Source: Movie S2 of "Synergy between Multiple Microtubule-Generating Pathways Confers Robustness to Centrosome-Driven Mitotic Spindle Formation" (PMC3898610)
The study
The authors use living Drosophila syncytial embryos, where many mitotic spindles form at once in a shared cytoplasm, to ask which sources supply spindle microtubules and how these relate to each other.

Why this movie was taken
It is part of the basic description of the cold-treatment assay, in otherwise unperturbed embryos. Embryos were followed to metaphase, kept on ice for 90 min to depolymerise microtubules, then returned to the spinning disk microscope at 22°C; imaging typically began about 30 s after removal from the cold. Left panel: Tubulin-GFP (green, microtubules) and Histone-RFP (red, chromatin). Right panel: a different embryo expressing EB1-GFP (grey), which marks growing microtubule plus ends. Five slices per stack. Each panel is 32.36 µm wide. A clock on the left panel runs from 00:00 to 03:52, apparently min:s; whether it also applies to the right panel is not stated.

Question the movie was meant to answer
Where do microtubules appear and grow after rewarming, relative to the centrosomes and the chromatin, and how does their arrangement change with time?

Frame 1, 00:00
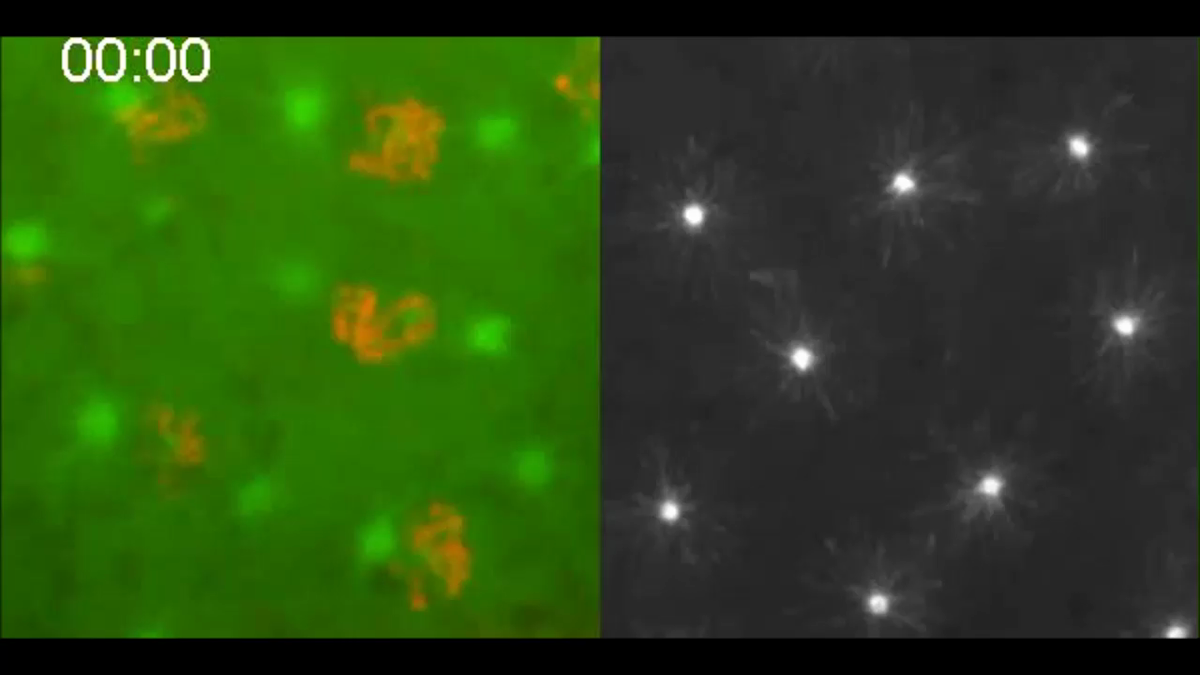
A syncytial fly embryo divides its nuclei nearly in step within one shared cytoplasm, each set of chromosomes normally held on a bipolar spindle between two centrosomes. From other work, spindle microtubules can be nucleated by γ-tubulin complexes at centrosomes, near chromatin through Ran-GTP and associated factors, and from existing microtubules through Augmin. Ice strips away most of the polymer but leaves the embryo in mitosis, so rewarming tests which sites rebuild microtubules, where and in what order.

Now the spindles are gone. Tubulin-GFP is spread through the cytoplasm as a high background, presumably mostly free dimer, and concentrates only in compact centrosomal spots. The condensed chromosomes, marked by Histone-RFP, lie in loose, looped clusters rather than tight metaphase plates, as expected without spindle fibres to hold them aligned. Centrosomes still flank several clusters, some about 5 µm away, with no fibres visibly bridging the gap.

In the other embryo, centrosomes are already active: EB1-GFP fills each one and marks short growing ends radiating in all directions, to about 3 µm. Regrowth probably began in the seconds before imaging. A faint wedge of EB1-GFP also lies between one pair of centrosomes, detached from both asters, so growth away from centrosomes may already have started there; without a chromatin marker its source is unknown. Faint tubulin inside one chromosome loop in the first embryo is indistinguishable from background.

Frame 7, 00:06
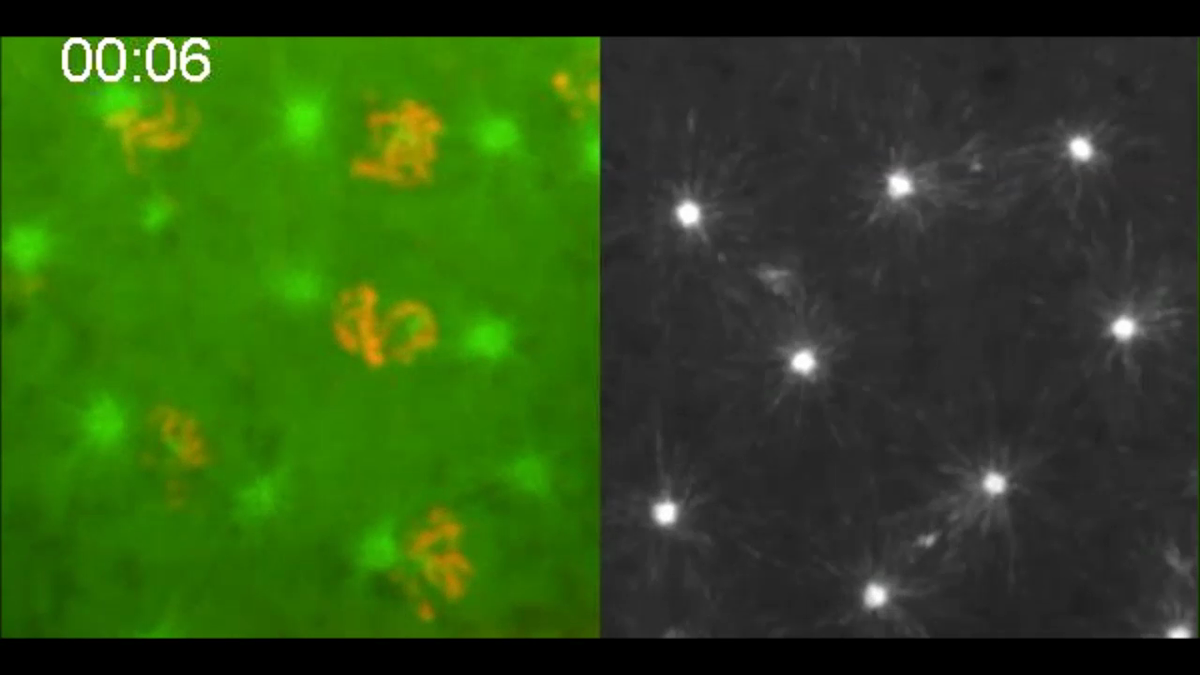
A second site of microtubule growth is emerging between the centrosomes. In the EB1-GFP embryo it appears one spindle at a time: the faint wedge already present between one pair sharpens, a compact patch shows between a second pair at about 00:02, and streaks with a small focus appear between a third by 00:06, each roughly 4 to 6 µm from either pole. This is where chromosomes should lie, so chromatin-driven nucleation is a good candidate; in other cold-treated fly embryos, dominant-negative Ran or Augmin inhibition abolishes growth around chromatin (PMC4659922). Without a chromatin marker, converging astral ends or surviving microtubule fragments remain possible here.

Meanwhile the asters expand, with some EB1-marked ends now about 5 µm from their centrosome, and Tubulin-GFP spots gain fuzzy, fibrous edges as dimer polymerises. Tubulin brightens slightly above the surrounding cytoplasm within two chromosome clusters, consistent with local assembly but still weak. The chromosomes remain looped and disordered, so microtubules are reappearing without yet visibly aligning them.

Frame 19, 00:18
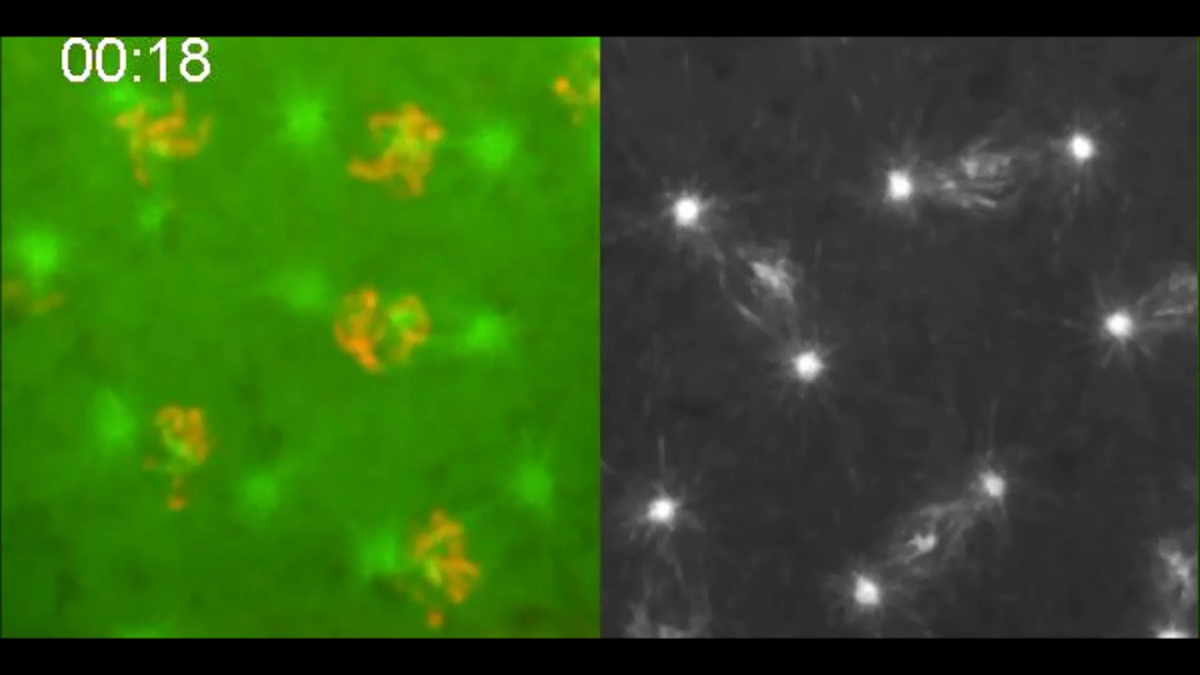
Growth is shifting from the round asters to the region between each centrosome pair, and spindle-shaped arrays are taking form. In the EB1-GFP embryo, the central patches widen and brighten about threefold, then from about 00:14 to 00:16 streaks reach from them toward the poles. Outward-facing astral ends become shorter and, around some centrosomes, sparser, while similar arrays emerge beside centrosomes at the field's edge. Poles lie about 9 to 10.5 µm apart, one pair having widened by roughly half a micrometre, so spindle shape is returning between poles already in place, which may be starting to be pushed apart.

A local cue, probably Ran-GTP around chromatin, could favour nucleation and stabilise ends growing inward, with Augmin probably contributing new microtubules. One pair shows a central patch before clear links to the poles, weakening the idea that converging astral ends alone made it; in another, streaks near one centrosome are prominent early, so both sources may contribute.

In the other embryo, Tubulin-GFP brightens within several chromosome clusters and centrosomal spots look more diffuse. The chromosomes remain unaligned, so microtubule assembly is ahead of chromosome alignment.

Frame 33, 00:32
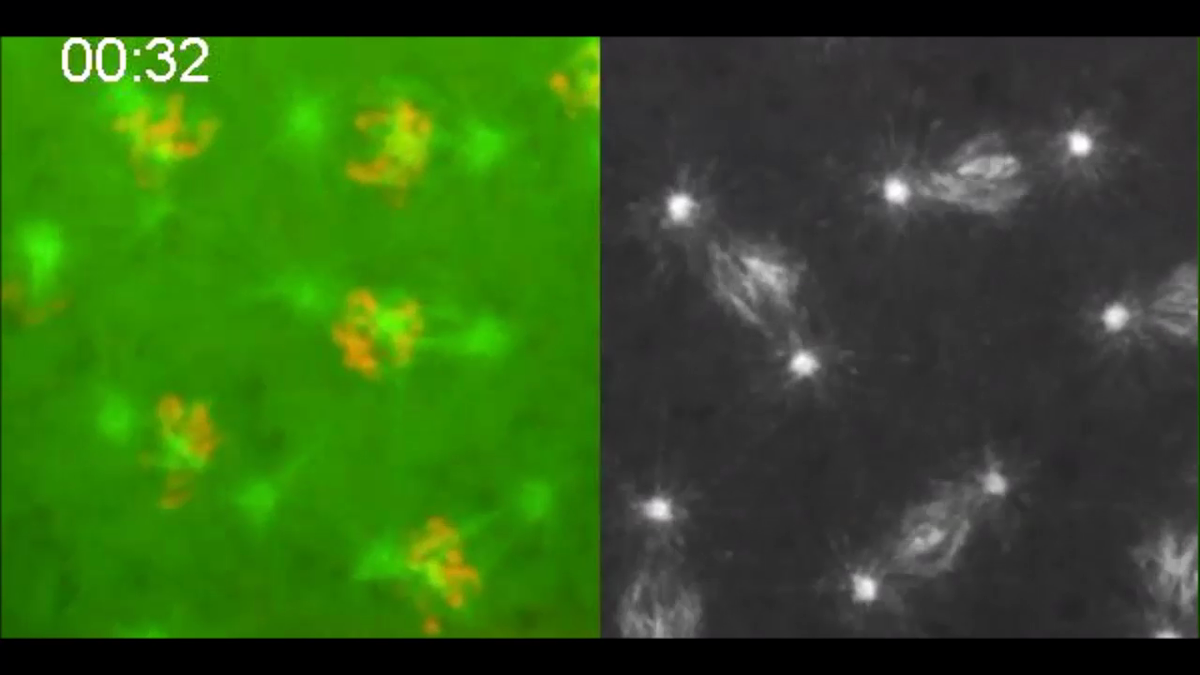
The spindles are gaining microtubules mainly through growth inside the spindle body. In the EB1-GFP embryo, the scattered central streaks merge into broad, tapered arrays of roughly parallel growing ends, while pole spacing hardly changes (about 9 to 11 µm) and the asters stay short. Such dense, aligned growth fits Augmin-dependent branching, which chromatin-driven growth itself requires in these embryos (PMC4659922), though motors and crosslinkers could also align the microtubules and centrosomal ones may contribute.

Connection to the poles is uneven. One array reaches almost to one centrosome but leaves a gap of about 3 µm, with only sparse ends, before the other; a second array sits between sparse gaps at both poles. The body therefore does not need dense links to the poles to fill in.

In the Tubulin-GFP embryo, fibres now join some centrosomes to chromosome clusters, most clearly beside the central one, and tubulin brightens further within several clusters. The chromosomes still form loose loops, so these connections have not yet produced visible alignment.

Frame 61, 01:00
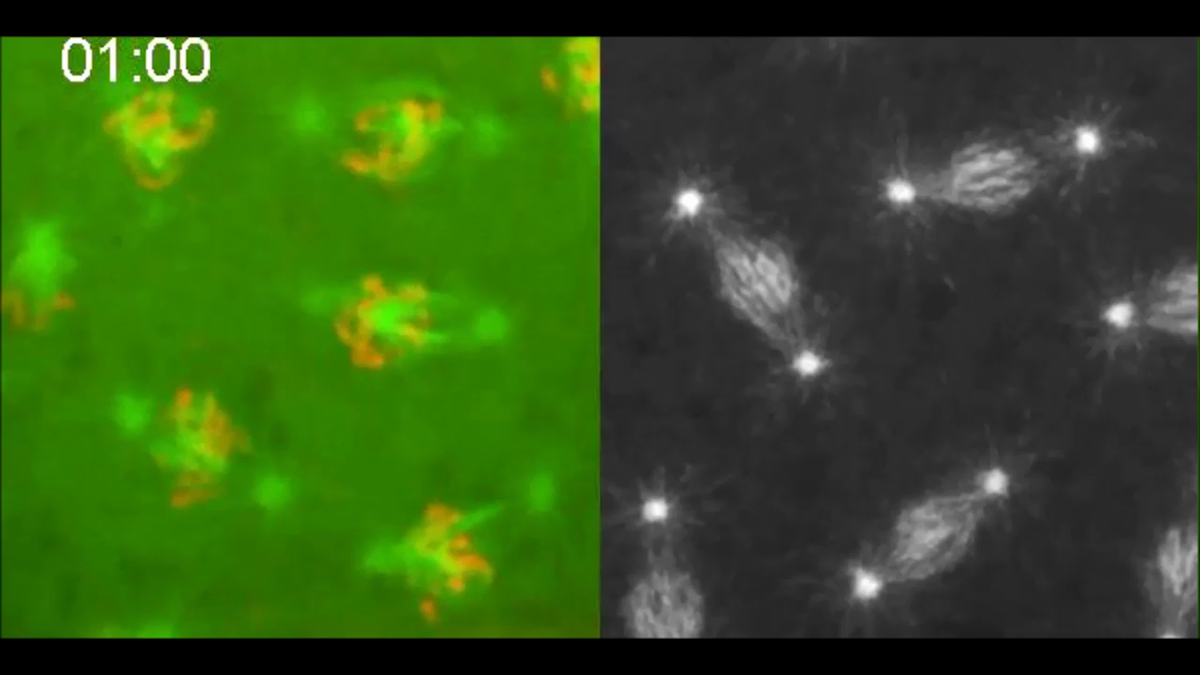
The spindle bodies are maturing from patchy growth zones into compact, ordered arrays. In the EB1-GFP embryo, the brightest central patches and ring-like foci even out by about 00:46 to 00:50, and growing ends then fill smooth, tapered bundles along the pole-to-pole axis. Pole spacing stays near 9 to 11 µm, so the microtubules are reorganising between stationary centrosomes. Crosslinkers and motors probably align and focus them while new nucleation, perhaps through Augmin, continues throughout the body. The pole that lagged now has more streaks reaching toward it, but that link remains sparse.

In the other embryo, Tubulin-GFP builds up most strongly inside the central chromosome cluster, with fibres bowing from it to one centrosome and a weaker link forming to the other. Several centrosomal spots dim, perhaps as the chromosomal region takes up dimer, though bleaching or focus could contribute. Some chromosomes open into arcs around the tubulin-rich centre, suggesting growing microtubules are starting to rearrange them, but no metaphase plate has formed.

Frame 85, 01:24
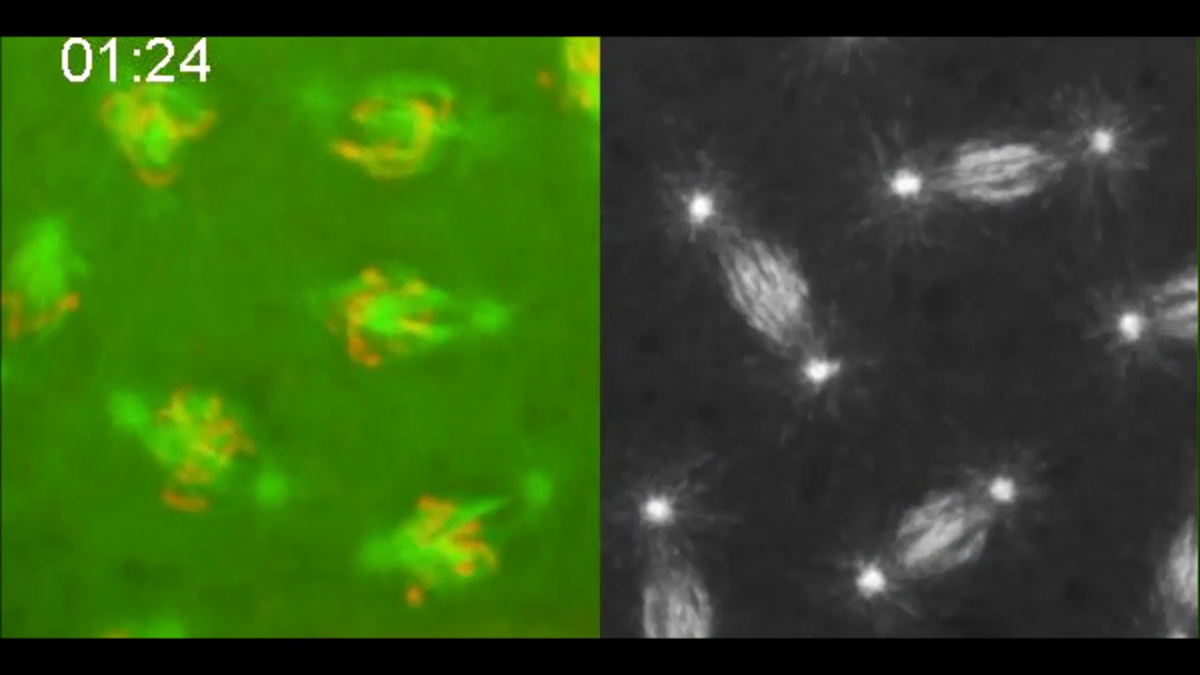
The spindles are now refining arrays they have already built, and some are lengthening. In the EB1-GFP embryo, growing ends inside each body resolve into more distinct longitudinal tracks. In the array whose link to one pole lagged, the poles move about half a micrometre apart, while about 3 µm of sparse growth remains on the lagging side and the denser link on the other side thins. The body becomes more symmetric because it loses part of its stronger link, not because it fills the gap. Sliding of antiparallel microtubules by motors such as kinesin-5, or pulling on the asters, could separate the poles, though tilt may contribute.

The array nearest the lower edge turns by about 5°, its body along with both centrosomes, so the two are probably coupled, unless cytoplasmic flow carries the whole assembly. Astral ends reach about 3 to 4 µm and brighten around several centrosomes, so the centrosomes keep producing microtubules while the body dominates.

In the Tubulin-GFP embryo, a broader fibrous link joins one centrosome to the lower-left chromosome cluster, and fibres bow around the upper-right cluster. Tubulin is becoming spindle-shaped there too, but the chromosomes remain arcs and loops with no plate, so attachments are probably still incomplete or poorly oriented.

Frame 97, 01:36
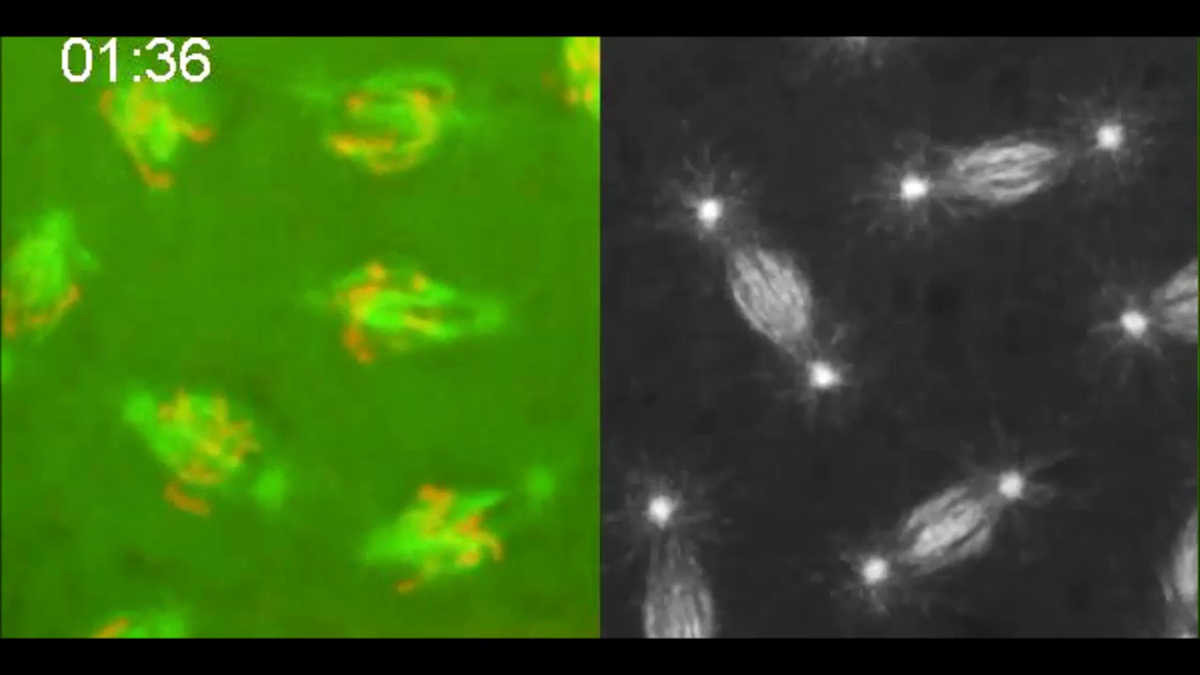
The spindles are holding an active steady shape, with bodies and pole spacing changing little while their ends remodel. In the EB1-GFP embryo, growing ends still fill the bodies and pole spacing stays near 9 to 11 µm. The array nearest the lower edge turns a few degrees further, peaking near 01:30, and its end toward one pole tapers while its middle stays about 2.4 µm wide, probably as motors and crosslinkers gather microtubules toward that pole.

The array with the sparse link becomes briefly blunter at that end, around 01:28 to 01:34, but the stretch of sparse growth before the centrosome stays at about 3 µm. Its end shape therefore changes without a measurable change in the gap, perhaps through microtubule turnover or tilt, and the body persists, consistent with substantial microtubule assembly within it.

In the other embryo, Tubulin-GFP fibres from the central cluster now merge more continuously with one centrosome, and the lower-left array broadens. One lower-right centrosome remains largely detached. Chromosomes still form arcs and loops, so spindle shape is returning well ahead of alignment.

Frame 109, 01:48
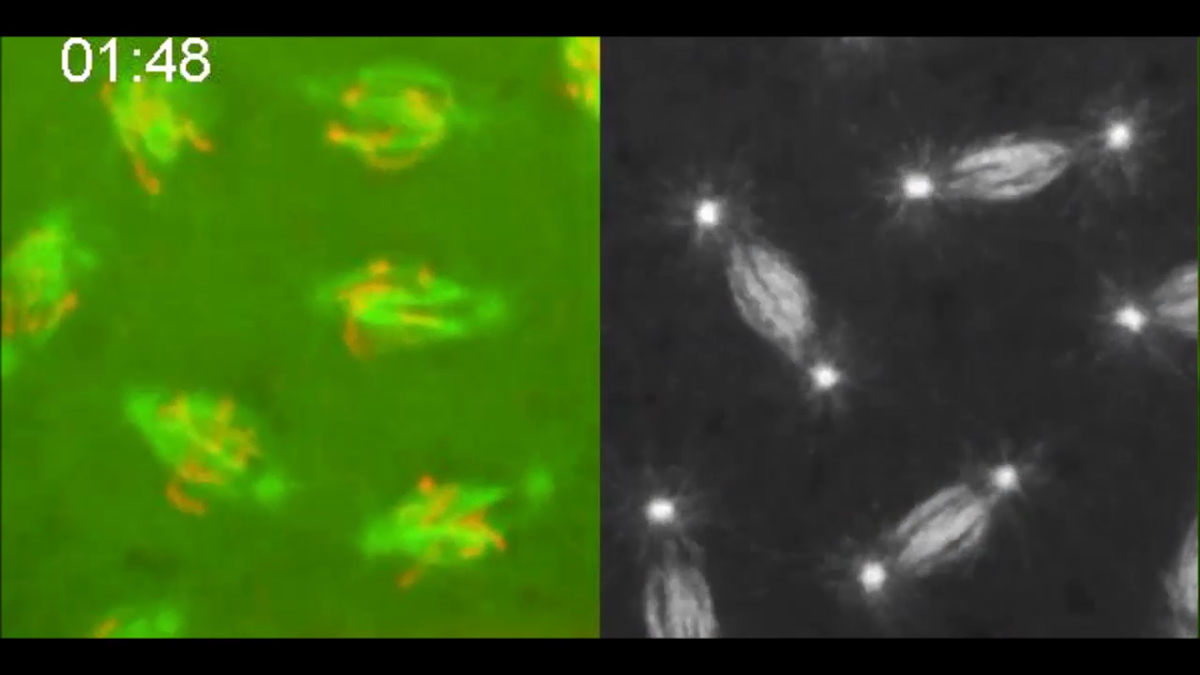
The spindle poles are shifting relative to the bodies between them, so the links at the ends are compliant. In the EB1-GFP embryo, the line between the two centrosomes of the array nearest the lower edge swings back by about 4 to 5°, undoing about half of its earlier turn, while the body rotates by only about a degree. Body and poles had turned together before, so their coupling is loose rather than rigid; cytoplasmic flow or pulling on the asters could move the centrosomes separately.

The array with the weak link changes at its end: by about 01:40 to 01:42 its blunt end narrows toward the distant centrosome, and that pole then moves outward by a few tenths of a micrometre. The dim gap stays close to 3 µm, so tapering alone does not make a dense connection. Turnover and motor-driven focusing probably reshape the end.

In the other embryo, tubulin in the lower-left array becomes more continuous with one centrosome, which stands out less as a separate spot. Chromosomes barely move and form no plate, so alignment still lags.

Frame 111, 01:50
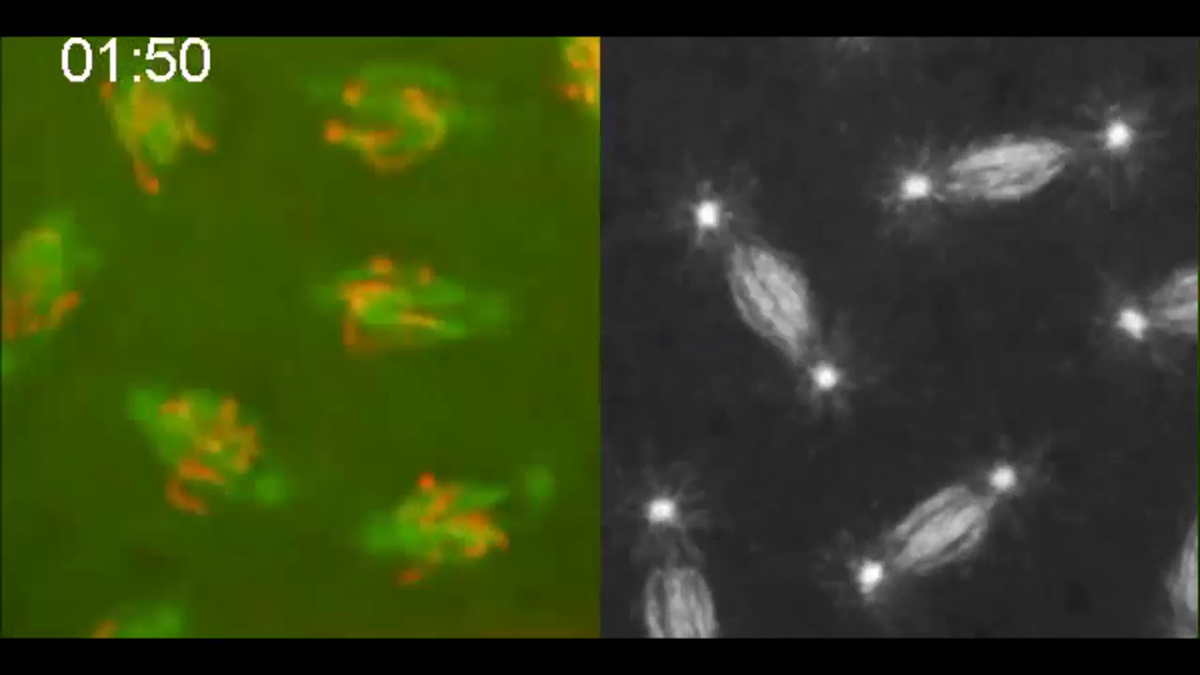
The spindles are essentially unchanged over these two seconds. In the EB1-GFP embryo, growing ends still fill the same tapered bodies, pole spacing holds, and the weakly linked array keeps its dim gap of about 3 µm before the distant centrosome. Individual streaks shift slightly, as expected if growing ends turn over within an array whose overall shape is stable.

In the other embryo, Tubulin-GFP drops abruptly, but it falls in spindles, centrosomes and open cytoplasm together, which points to a change in illumination or display rather than microtubule loss. Depolymerisation would release dimer and should raise the cytoplasmic signal, not lower it. The fibrous links and detached lower-right centrosome stay in place, and the Histone-RFP-marked chromosomes keep the same arcs and loops. Tubulin brightness therefore cannot be compared directly across this step, while spindle shape still can; by that measure, assembly persists and alignment still lags.

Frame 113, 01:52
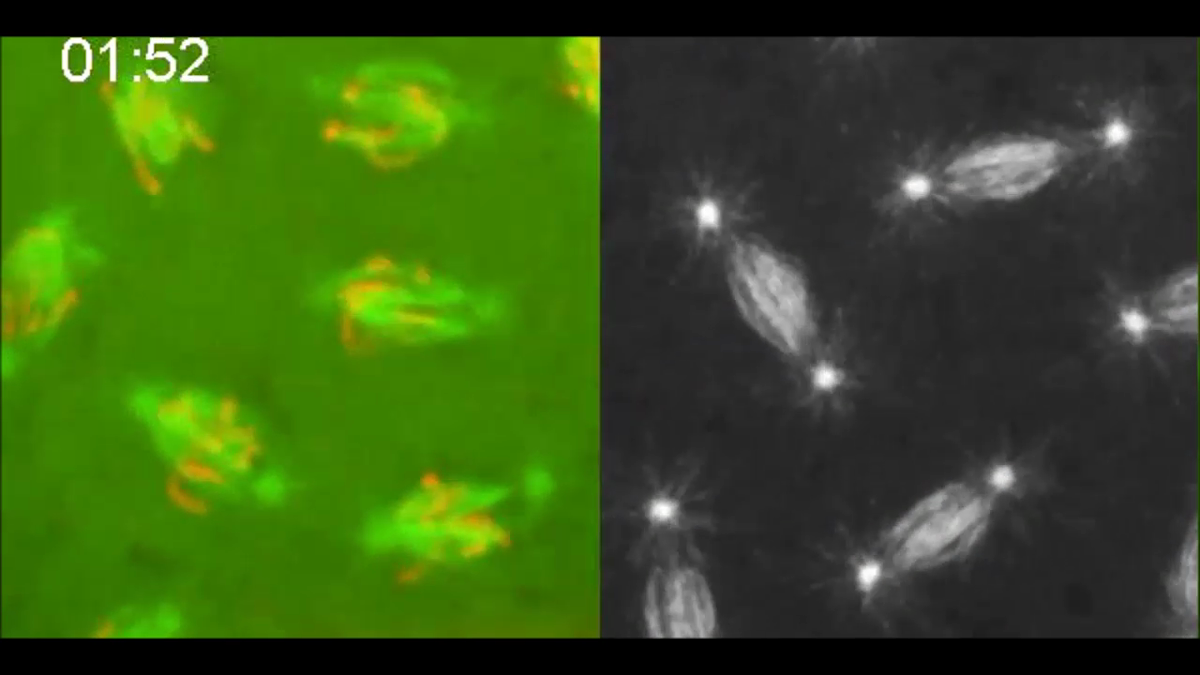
The spindles hold their architecture over these two seconds, and the returning Tubulin-GFP signal settles the question raised by its sudden dimming. Signal rises together in spindles, centrosomes and open cytoplasm, and the same fibrous links reappear around chromosomes that have not moved. Microtubules could hardly disassemble and rebuild identical arrays that fast, and a shift between dimer and polymer would not brighten both pools at once, so the dip was an illumination or display fluctuation.

In the EB1-GFP embryo, growing ends still fill the tapered bodies, and fine astral rays change around centrosomes that stay in place. That fits rapid turnover of individual plus ends within arrays whose overall shape is stable. The weakly linked array still has only sparse growth before its distant pole. Chromosomes marked by Histone-RFP remain in arcs and loops, so alignment still lags behind spindle assembly.

